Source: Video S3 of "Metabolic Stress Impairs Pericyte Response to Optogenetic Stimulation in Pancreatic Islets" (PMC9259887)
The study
The authors use optogenetics in living, anaesthetised mice to test how pericytes, cells lining capillaries, act on blood flow in pancreatic islets, and whether 16 weeks of high-fat diet matters. Mice are NG2-Cre x ROSA26-ChR2-tdTomato: NG2-positive cells, including pericytes, carry a channel opened by blue light.

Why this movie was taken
To compare stimulation in two diets. Left: islet of a normal diet-fed mouse; right: islet of a high-fat diet-fed mouse. The exposed pancreas is filmed by epifluorescence in a single z-plane. Grey is D2-labelled dextran injected into the blood, so plasma is bright and red blood cells appear as dark shadows; pericytes are not shown. A 473 nm laser gives 10 flashes of 150 ms at 1 Hz through an optic fibre. Flashes look faint because the filter removes most laser light; white bars mark them. Recorded at 150 frames/s, with one frame in five kept (30 frames/s); about half the frames in this file seem to be repeats. No clock or scale bar is visible in the frames checked.

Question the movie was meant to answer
How does blood flow in each islet behave before, during and after the light flashes, and do the two diets differ?

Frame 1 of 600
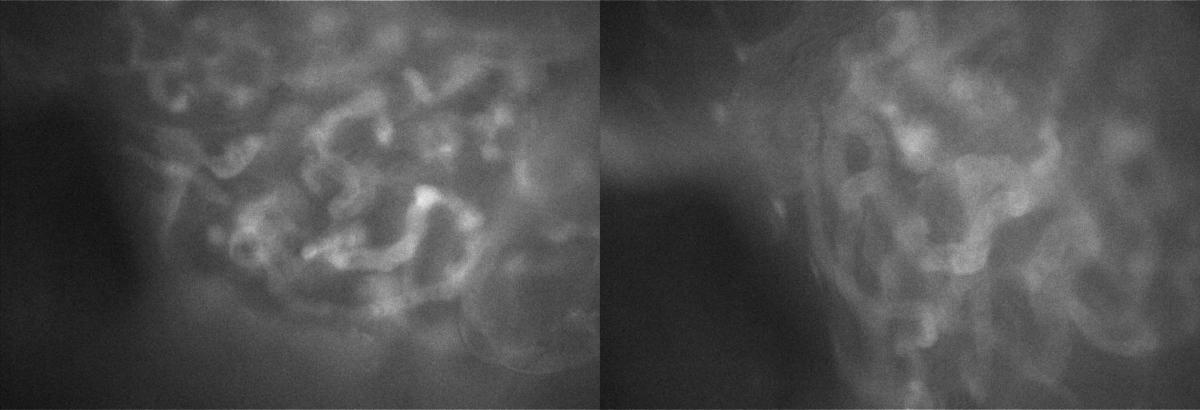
Each islet is a cluster of endocrine cells threaded by a dense, winding capillary network that brings glucose to the β-cells and carries insulin away. Pericytes wrap these capillaries, and smooth muscle cells ring the arterioles that feed them. In other vascular beds, depolarising these mural cells admits calcium and drives actomyosin contraction; because resistance rises steeply as a vessel narrows, even slight constriction can slow red cells. Here blue light should open ChR2 in NG2-positive cells, testing whether they can restrain islet flow and whether a high-fat diet alters that control. NG2-Cre can also mark arteriolar smooth muscle, so a flow change alone would not pinpoint the capillary pericyte.

No flash is marked yet, so this is the baseline. Dextran-bearing plasma fills both networks, showing that the vessels are open to the circulation: tight, looping capillaries in the normal-diet islet, and broader, more blurred, branching channels in the high-fat-diet islet. That breadth might reflect dilated vessels, but overlapping out-of-focus capillaries would look similar, and one islet per diet cannot separate diet from individual variation. Individual red-cell shadows are not clearly resolved, and a single frame cannot show flow speed; their movement over the next frames will set the baseline.

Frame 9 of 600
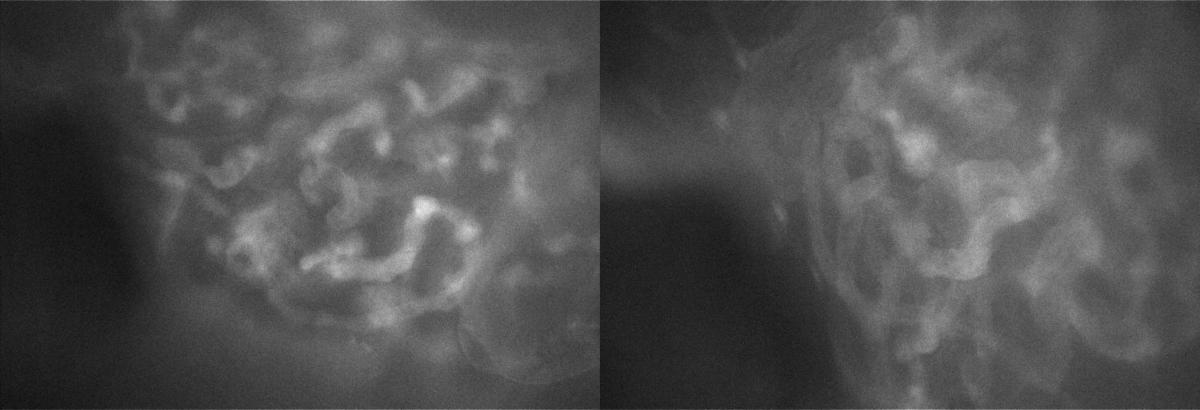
Both islets are being perfused briskly at rest, with no flash marked. Red cells file through the capillaries as dark gaps in the labelled plasma, and with each animal's movement discounted these gaps advance along their vessels from frame to frame. In the normal-diet islet they run along the lower-margin capillary, up its far limb and over the bend, then down the bent capillary toward its forked end, covering about half a vessel width per frame, or roughly 14 widths per second. In the high-fat-diet islet they leave a junction in the broad channel and run down into the loop beyond it at about 9 channel widths per second. Those speeds are each islet's own resting reference; the scale of the two views is not given, so they do not rank the diets.

The capillaries hold their course and calibre over this quarter of a second, so mural-cell tone appears steady. The tissue itself is not still: the normal-diet islet slides by about half a vessel width, all its vessels together, which is movement of the animal and not a vascular response.

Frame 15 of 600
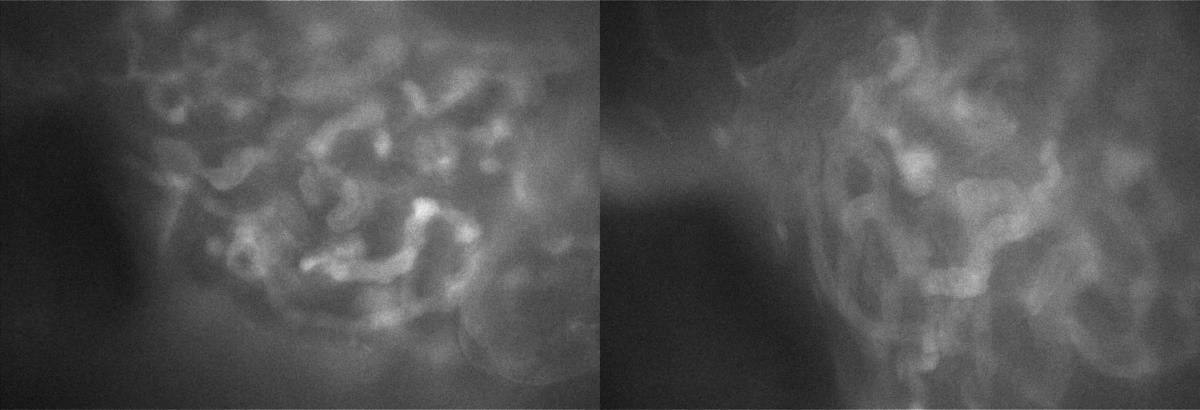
Resting flow continues while both islets are carried bodily by their animals' movement, with no sign that vessels are constricting. Over about 0.2 s the high-fat-diet islet's bright vessel spot, its broad bent channel and the surrounding loops all drift the same way by a fraction of a vessel width, keeping their spacing. This is probably breathing: the diaphragm pushes the exposed pancreas, and a steady one-way drift fits a breath better than the heartbeat, which in anaesthetised mice usually cycles several times a second. Some loops also sharpen, suggesting that the tissue moves slightly through the focal plane, so small changes in apparent calibre cannot be read as mural-cell contraction.

The normal-diet islet finishes the drift it began at the start, about a third of a vessel width more, and has just turned back. Its bent capillary keeps its course and width.

No flash is marked. Along the bent capillary and the broad channel, red-cell gaps keep advancing in the same directions and at nearly the same speeds as before, so the tissue movement does not visibly interrupt flow.

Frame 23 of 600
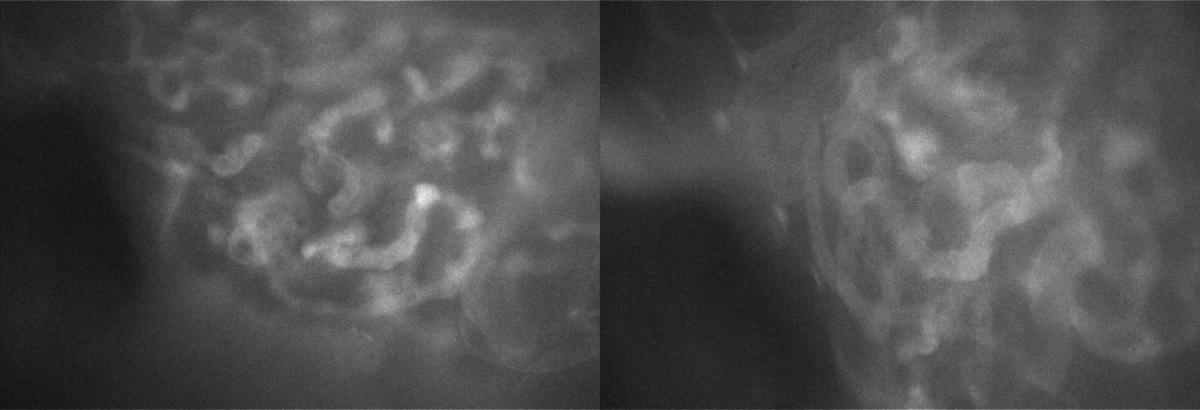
Both islets now make their quick return, which fits cyclic breathing movement and not a vascular response. The high-fat-diet islet's vessel spot and broad bent channel creep a little further one way, then reverse together and move back by most of a channel width within the last 0.1 s. The channel keeps roughly the same calibre, whereas constriction would draw its walls inward while the vessel's centre stayed put. The slow drift followed by a quick return is probably one breath, although heartbeat could contribute.

The normal-diet islet returns slightly earlier, by about two-thirds of a vessel width in roughly 0.2 s, then comes to rest with its capillaries keeping their layout. It is a different animal, so the two movements need not be synchronised.

No flash is marked. Once this movement is discounted, red cells keep running along the bent capillary and along the broad channel at their earlier speeds and in the same directions, so both islets remain at resting perfusion.

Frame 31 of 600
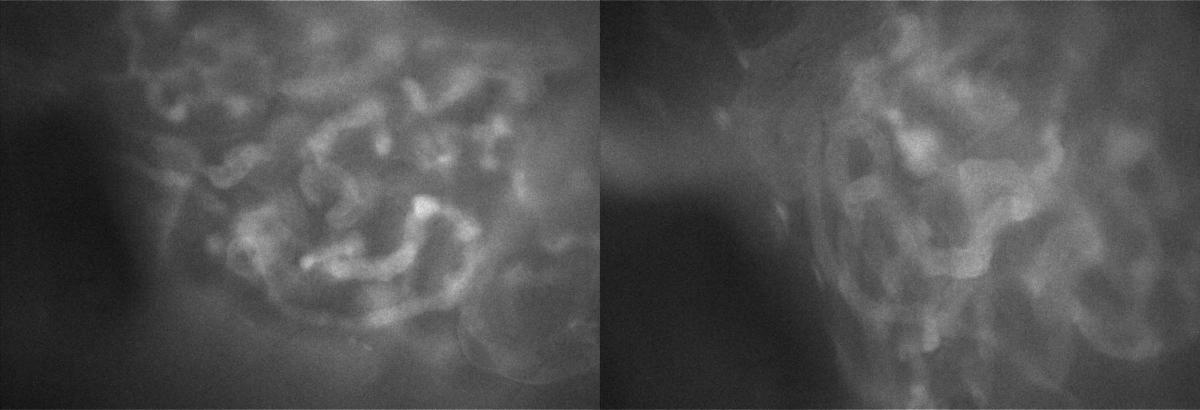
The normal-diet islet is now the one being carried by its animal's movement, while resting perfusion continues. Over about 0.27 s its bright bent capillary, forked end and neighbouring loops slide together by about half a vessel width, faster at first and then slowing. The bent capillary keeps its course and roughly its width, so this is tissue displacement, not mural-cell constriction. Part of a breath is the likely cause. The capillary along the islet's lower margin becomes more continuous, probably because the tissue also shifts slightly through the focal plane.

The high-fat-diet islet has almost settled after its quick return, and its broad channel keeps its calibre. One islet coasting while the other rests fits two animals breathing independently, and argues against a shared disturbance of the recording.

No flash is marked. Red cells still stream along the bent capillary, the lower-margin capillary and the broad channel at the speeds seen from the start, so each islet has a steady baseline against which a response to light can be judged.

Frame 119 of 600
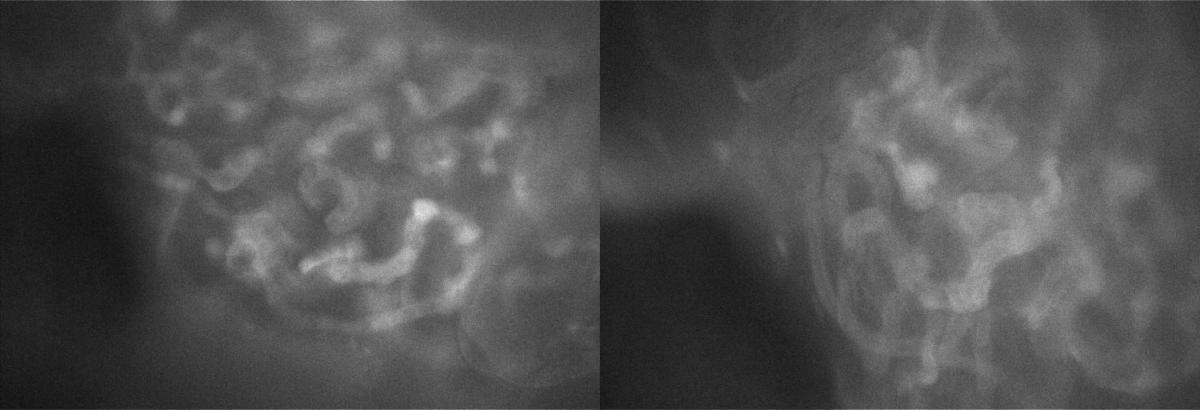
The first flash has just ended, and both islets are still perfused at their resting rate. Red cells have streamed along the bent capillary, the lower-margin capillary and the broad channel at nearly constant speed throughout the baseline of about 3.8 s, and in the last few frames, during the flash, their speed is not clearly different. Blue light opens ChR2 within milliseconds, so NG2-positive cells in its reach should already be depolarised; calcium entry and actomyosin contraction have to follow before resistance can rise, so an unchanged flow within about 0.15 s is expected.

Neither network has visibly constricted. The normal-diet islet's bent capillary and the high-fat-diet islet's broad channel keep their width and course.

Both islets have meanwhile repeated their movement several times with great regularity, every 0.73 s in the normal-diet animal and every 0.83 s in the high-fat-diet animal. Such rates, about 82 and 72 per minute, fit breathing under anaesthesia and are far too slow for a mouse heart. The rhythm was established before any light, so the flash did not trigger it.

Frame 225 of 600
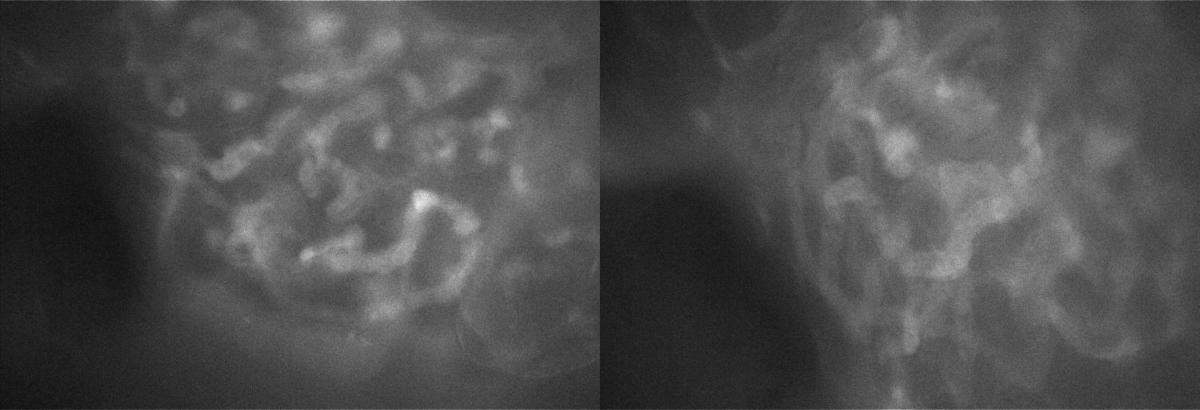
Light has brought red-cell flow close to a halt in both islets. In the normal-diet islet, cells in the bent and lower-margin capillaries begin to slow about 0.2 s after the first flash starts, are at half speed by roughly 0.3–0.5 s and near a fifth or less by 1 s. In the high-fat-diet islet, slowing begins after about 0.4 s, passes half speed near 0.6 s and reaches about 15% in the broad channel by 1 s. Four flashes in, cells only creep in these vessels, at less than a tenth of resting speed, and the slow plasma gaps are now easy to follow. The likely cause is contraction of ChR2-bearing mural cells raising resistance.

The capillaries do not close or empty: widths change by no more than about a tenth, within what focus could produce. Such slight narrowing could not by itself slow the whole network this much, so the main resistance is probably out of view, at the feeding arteriole or capillary entrances. Breathing continues unchanged, so the animals' movement is not the cause.

At about 3 s, two normal-diet capillaries, one hooked, regain fast cells while the bent capillary stays slow, so flow is being redistributed. The high-fat-diet islet also slides sideways from about 0.5 s after the first flash; the cause is unknown.

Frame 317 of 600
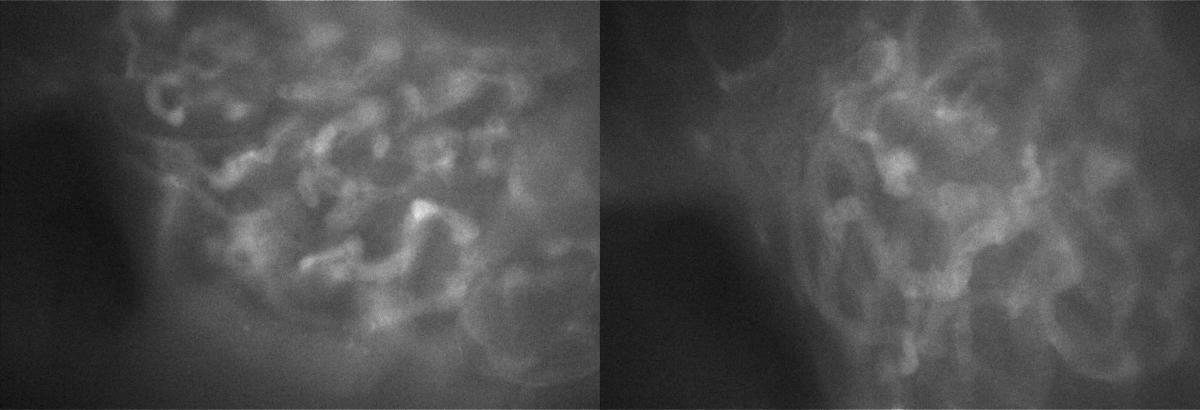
Flow is held near standstill through the seventh flash. In the normal-diet islet, cells in the bent capillary move at about 3–4% of resting speed and those along the lower margin at about 8%; in the high-fat-diet islet's broad channel they move at about 3%. Flashes 1 s apart probably renew mural-cell calcium and tension before they fade, so no recovery appears between them.

The arrest is not uniform. In the normal-diet islet, the hooked capillary and a neighbouring one carry fast cells for much of this interval, then slow again by about 6–6.5 s after the first flash, as if the feeding resistance varied between branches. In the high-fat-diet islet, the creeping gaps at the lower end of an outer loop appear to reverse direction, as can happen when driving pressure nearly vanishes and small pressure differences decide direction.

Dextran-bearing plasma still fills both networks, so a filled capillary here is not a flowing one. The middle of the normal-diet bent capillary is about a tenth slimmer than at baseline, but its ascending limb is not, and parts of the broad channel are slightly slimmer too. Mild contraction, passive collapse under lower pressure and a small focal shift could each explain this.

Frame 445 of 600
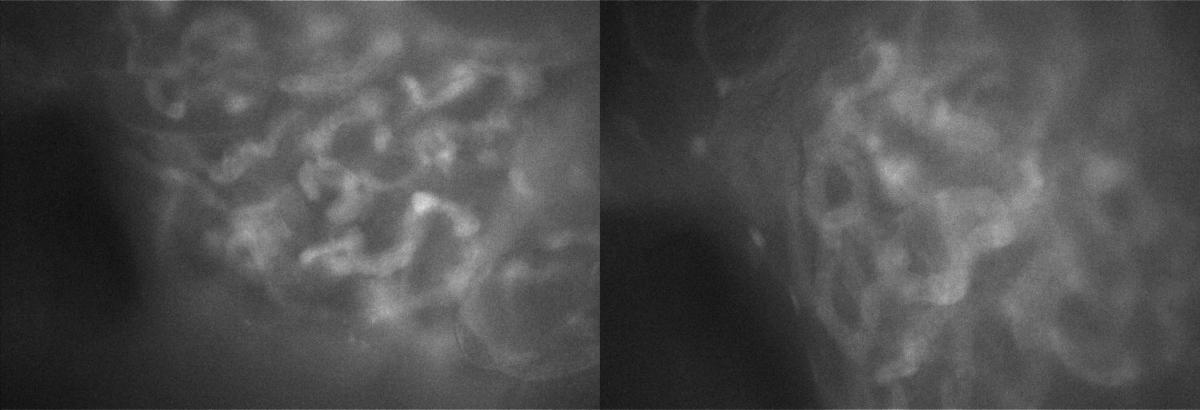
The light train has ended and the two islets now differ. Both stayed near standstill through the tenth and last flash, at about 13 s, and for about another second in the dark; in the high-fat-diet islet's broad channel the gaps had stopped moving measurably. The normal-diet islet then restarts: about 1.2 s after the last flash, cells in its bent and lower-margin capillaries accelerate in their original direction, and half a second later they are well over half their resting speed. The high-fat-diet islet is still stalled, 1.7 s after the last flash. ChR2 closes within tens of milliseconds of darkness, so the lag probably reflects calcium clearance and mural-cell relaxation. With one islet per diet, the difference cannot be assigned to the diet.

A short capillary near the normal-diet islet's upper margin brightened during the late arrest and is still bright. Cell-poor plasma trapped there is likely, although focus could contribute.

Midway through this interval the high-fat-diet islet jumped to a different depth within a few frames: some fine loops faded while others appeared, and the change persisted. That was well after its flow had stopped, so it did not cause the arrest.

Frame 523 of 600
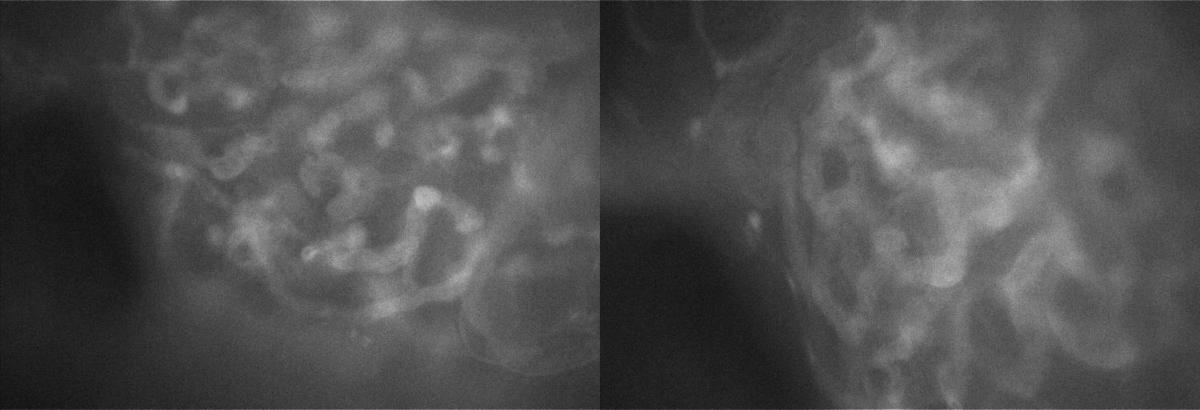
Flow has returned in both islets, sooner in the normal-diet islet. Its red cells regain their resting speed within about 2 s of the last flash and keep accelerating, to about twice that speed in the bent capillary. The high-fat-diet islet restarts about 2 s after the last flash, passes half its resting speed at about 3 s and is back near its resting speed by about 4 s. Both run in their original directions, and the outer loop that appeared to creep backward resumes its forward course. The overshoot in the normal-diet islet resembles reactive hyperaemia, in which metabolites built up during poor perfusion relax mural cells; that cause is a guess here.

The short capillary near the normal-diet islet's upper margin dims as flow restarts, probably because moving red cells replace trapped plasma. The middle of the bent capillary is back to its resting width, so its slight slimming accompanied the arrest.

In the high-fat-diet islet, a V-shaped branch beside the broad channel and the loops below it become clearer. Tissue settling through focus probably contributes, since other structures sharpen with them. A slower recovery in one high-fat-diet islet is suggestive, not a diet effect.

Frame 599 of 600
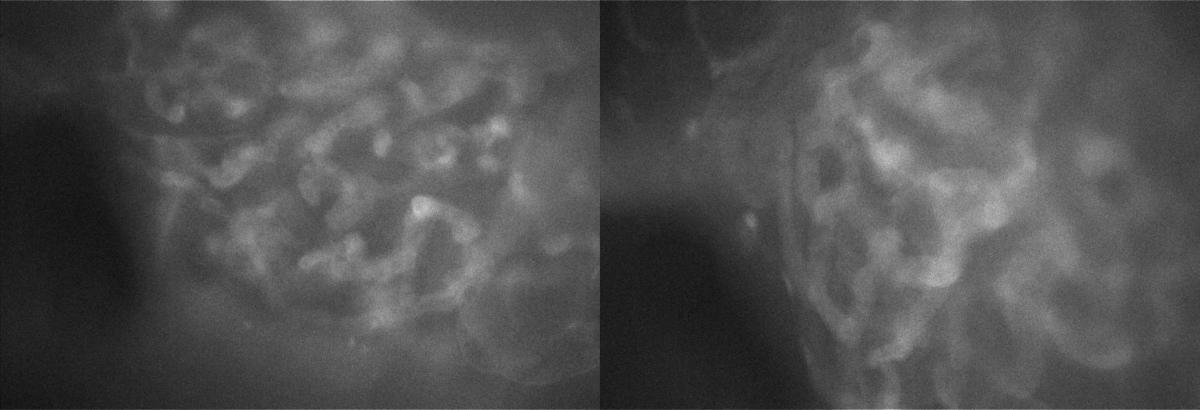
Both islets end the recording with flow above its resting level. In the normal-diet islet's bent capillary, red cells hold at nearly twice their resting speed. In the high-fat-diet islet, where recovery was slower, cells in the broad channel continue to accelerate and finish at roughly 1.4 times resting speed. Mural cells have therefore let go of whatever restrained flow during the train, and the overshoot may reflect relaxation by accumulated metabolites. The recording stops before either islet returns to rest, so the length of the overshoot is unknown.

The networks keep their layout. The normal-diet islet's bent capillary is dimmer but no slimmer than at baseline, and its lower-margin capillary is less continuous; more red cells per length of vessel or a change of focus could explain both. The V-shaped branch in the high-fat-diet islet blurs again, as expected if its earlier clarity came from focal depth.

Breathing continues every 0.73 s and 0.83 s, the same rates as before and during the light, so respiration did not stop or change with the flow. The arrest was local or vascular and fully reversible within seconds.

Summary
Islet capillaries bring glucose to the endocrine cells and carry insulin away, while mural cells (pericytes, and arteriolar smooth muscle upstream) can set vessel resistance. Here ChR2 should let blue light depolarise NG2-positive cells and so make them contract.

Before light, red cells stream steadily through both islets (0 to about 3.8 s). Ten flashes follow, from about 3.8 to 13.2 s. Slowing begins about 0.2 s after the first flash starts in the normal-diet islet and about 0.4 s in the high-fat-diet islet; by 1 s cells in the main capillaries move at about a fifth of resting speed or less, and later in the train at about 3–8%. Plasma still fills the capillaries, so filling alone hides the arrest. Flow restarts about 1.2 s (normal diet) and 2 s (high-fat diet) after the last flash, regains resting speed by about 2 s and 4 s, and ends at nearly 2 times and 1.4 times resting speed.

Capillary width changes by no more than about a tenth. Breathing carries each islet every 0.73 s (normal diet) or 0.83 s (high-fat diet), unchanged by light. The high-fat-diet islet also slides sideways and jumps in depth during the train.

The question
In both islets, flow is steady before the flashes, nearly stops during them and recovers with an overshoot afterwards. The fall follows the first flash within half a second and lifts only after the last, so light is very probably the cause. The paper's other movie of a stimulated normal-diet islet shows a similar reversible fall, while a larger vessel beside that islet keeps flowing, which argues against a failure of the general circulation. No islet without ChR2 is shown, so a direct effect of light or heat is not excluded.

The two islets differ in timing and not in whether they respond: the high-fat-diet islet slows slightly later and recovers later. With one islet per diet, this cannot be called a diet effect.

The movie does not show which cell acts. In brain, ChR2 in pericytes narrowed capillaries by about 8% and cut red-cell flow by about 42% during a one-minute stimulus (PMC7201096). The stronger, faster, network-wide arrest here, with little capillary narrowing, points to resistance at the feeding arteriole or capillary entrances; NG2-Cre would also target that smooth muscle.

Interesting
1. The high-fat-diet islet has broader-looking channels than the normal-diet islet before any light. This could reflect capillary dilation or remodelling as the islet adapts to insulin demand. Confidence is low, because overlapping blurred vessels look similar. Confocal or two-photon stacks, measured blind in several animals per diet, would test it.

2. The arrest is uneven. Two normal-diet capillaries regain fast cells for about 3 s in mid-train, while the bent capillary barely moves; one high-fat-diet loop appears to creep backward. Branch-by-branch resistance may redistribute flow inside an islet (moderate confidence). Light restricted to the feeding arteriole or to one capillary, with red-cell tracking in every branch, would locate the control point.

3. Flow overshoots after the train, earlier in the normal-diet islet. Reactive hyperaemia is a guess. Longer recordings, adenosine-receptor block and ChR2-negative mice, several per diet, would test it and the difference in recovery.

4. A large, rounded, faintly outlined structure borders the normal-diet islet (frames 1–599). It could be an adipocyte or an acinus edged by capillaries; confidence in either is low. A neutral-lipid dye, with perilipin and amylase staining of the same region, would identify it.

